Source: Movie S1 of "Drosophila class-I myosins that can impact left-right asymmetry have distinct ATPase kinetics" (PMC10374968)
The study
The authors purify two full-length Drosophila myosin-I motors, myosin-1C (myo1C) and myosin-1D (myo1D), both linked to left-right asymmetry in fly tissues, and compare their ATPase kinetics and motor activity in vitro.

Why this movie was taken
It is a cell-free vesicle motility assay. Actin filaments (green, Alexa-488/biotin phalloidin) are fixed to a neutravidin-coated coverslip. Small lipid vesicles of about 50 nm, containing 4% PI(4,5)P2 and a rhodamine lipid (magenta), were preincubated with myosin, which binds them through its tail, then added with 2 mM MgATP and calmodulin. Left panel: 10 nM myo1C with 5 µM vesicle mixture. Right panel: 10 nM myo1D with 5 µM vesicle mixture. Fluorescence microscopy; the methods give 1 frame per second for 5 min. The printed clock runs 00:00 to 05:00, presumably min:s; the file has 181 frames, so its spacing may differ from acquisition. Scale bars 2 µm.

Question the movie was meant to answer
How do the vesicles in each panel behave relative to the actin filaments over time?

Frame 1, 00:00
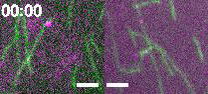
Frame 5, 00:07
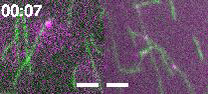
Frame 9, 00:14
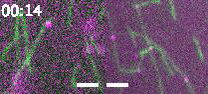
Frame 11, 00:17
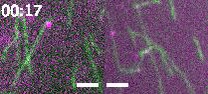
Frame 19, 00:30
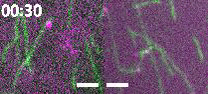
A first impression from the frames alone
The one lasting myo1C vesicle stays put for five minutes with actin still ahead, while myo1D cargo travels. Seen: the spot moves less than about 0.1 µm from 00:00 to 05:00, stays bright, and has roughly 0.6 µm of visible actin beyond it. No other rhodamine in this panel travels along actin. Myo1D vesicles paused for tens of seconds but restarted. Inference: myo1C may dock or anchor membrane to actin rather than haul it, dividing roles between two related motors. One spot cannot exclude sticking to glass or a dead motor.

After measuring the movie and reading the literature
One myo1C vesicle stays put, as already reported
In the myosin-1C half of the movie the only lasting vesicle (1 of 1) sits still beside an actin filament for five minutes while myosin-1D vesicles travel, which the authors already report as actin binding without transport, and one spot cannot tell docking from sticking to the glass.

Myosin-1C and myosin-1D are fly motors that link membrane to actin. The movie asks whether lipid vesicles carrying either motor travel on fixed actin filaments.

First, what is missing: fields without motor, actin or ATP, and counts over many fields, are needed to show docking. The paper offers one movie, so these tests cannot be run.

The first reader's observation holds for one vesicle in one field. It is present in 181 of 181 frames and, apart from one bad fit, stays within 68 nm of its median position. Its slow shift of about 60 nm is probably not motion on actin, because a static spot away from actin in the myosin-1D panel shifts about 53 nm the same way. The actin layer appears to be a repeated still image, so "actin ahead", about 0.7 µm past a bend, refers to that still. No run was found on seven of seven traced myosin-1C filaments. The same scan finds myosin-1D runs and slow planted runs, but would be weak for fast runs on the shortest filaments. One myosin-1D vesicle paused for 33 s and resumed.

Why the vesicle is still is untested. Docking would fit the paper's kinetics: attachments of about 1 s for myosin-1C against 0.11 s for myosin-1D. The only lasting spot in that panel lies near actin and none was found away from it, which favours docking, but the count is one and dim spots would be missed. Against it, 10-16% of the field lies this close to actin, a lasting spot away from actin exists in the other panel, and active myosin-1C moves actin at 21-33 nm/s in the same study. If that speed carried over to vesicles, micrometres of travel would be expected. Sticking or inactive heads therefore fits slightly better, by inference only.

The finding is not new. The abstract states "actin binding but no transport by myo1C"; the Results cite this movie for occasional binding without motility, and report more binding at 50 nM. The Discussion proposes sustained tension for myosin-1C, myosin-I tethers, and vesicle transport for myosin-1D. Figure 10 plots only myosin-1D vesicles and the supplement adds only a caption. What remains new is the dwell of a single spot. A later paper cites the source as showing shorter myosin-1C vesicle runs; neither the source's text nor this movie shows them.

Verdict: real, ordinary and already in the source paper; docking remains untested.

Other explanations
1. Docking by live myo1C (first reader; source paper). For: the 1 lasting spot lies near actin and none was found off actin in that panel; paper's dose dependence; attachment about 1 s versus 0.11 s for myo1D; high duty ratio. Against: live gliding motors should creep; no new lasting landing seen; n = 1; no control fields. About 38%.
2. Transport blocked by a filament end, bend or obstacle. For: the filament bends at the spot; 1 measured myo1D vesicle paused 33 s. Against: about 0.7 µm of imaged actin ahead and several µm behind; 300 s is far longer; polarity unknown. About 9%.
3. Saturation, compression or fixed-pixel artefact. For: saturated core, repeated background noise. Against: particle-like blur (sigma 2 px), fluctuation, sub-pixel drift. About 2%.
4. Slow transport. For: net 56 nm along the filament. Against: the off-actin spot shifts about as much. About 1%.

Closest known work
PMC10374968 (source, opened): nearest known; same assay, movie, conclusion and division-of-roles model. Left as new: only the 5 min dwell and position of this one spot.
PMC10646037 (opened): Drosophila myosin IC on lipid bilayers glides and rotates actin, so bilayer-bound myo1C can be active; repeats the tether idea. It cites the source as showing that myo1C vesicles move processively with a shorter run length, which conflicts with the source's text.
PMC4860596 (opened): vertebrate Myo1c on fluid bilayers powers gliding and small sustained forces; no vesicle docking on fixed actin in the passages read.
PMC12012472 (opened): calls Myo1c a slow transporter and Myo1b a tension-sensitive anchor; commentary.

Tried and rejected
- Motion along the filament: 56 nm net rejected as transport because an off-actin spot in the other panel shifts about as much.
- Actin as a drift reference: rejected, as it behaves like a repeated still image.
- Frame-by-frame detection as proof that nothing else moves: too insensitive (amplitude 80 found 41%, 0% before frame 22); replaced by kymographs with planted runs. Display gain differs between panels, so planted amplitudes are not calibrated to real myo1D vesicles.
- Static-spot search: came out partly against my reading (1 near actin, 0 off actin in the myo1C panel). Its planted-spot check failed with an error for the myo1D panel and was not repeated, so sensitivity there is unmeasured.
- Short myo1C landings: other detections fall within 2 px of actin 14% of the time against 10% of area; three consecutive-frame links, all near the right edge.
- Bleaching as a measure of vesicle content: rejected because of saturation and display jumps.
- Speed: three fitted myo1D segments run at 160-225 nm/s on the printed clock and bar, above the paper's mean of 53 ± 32 nm/s; two of the three are within the plotted 0-200 range. Clock or scale may be off, so absolute values are conditional.

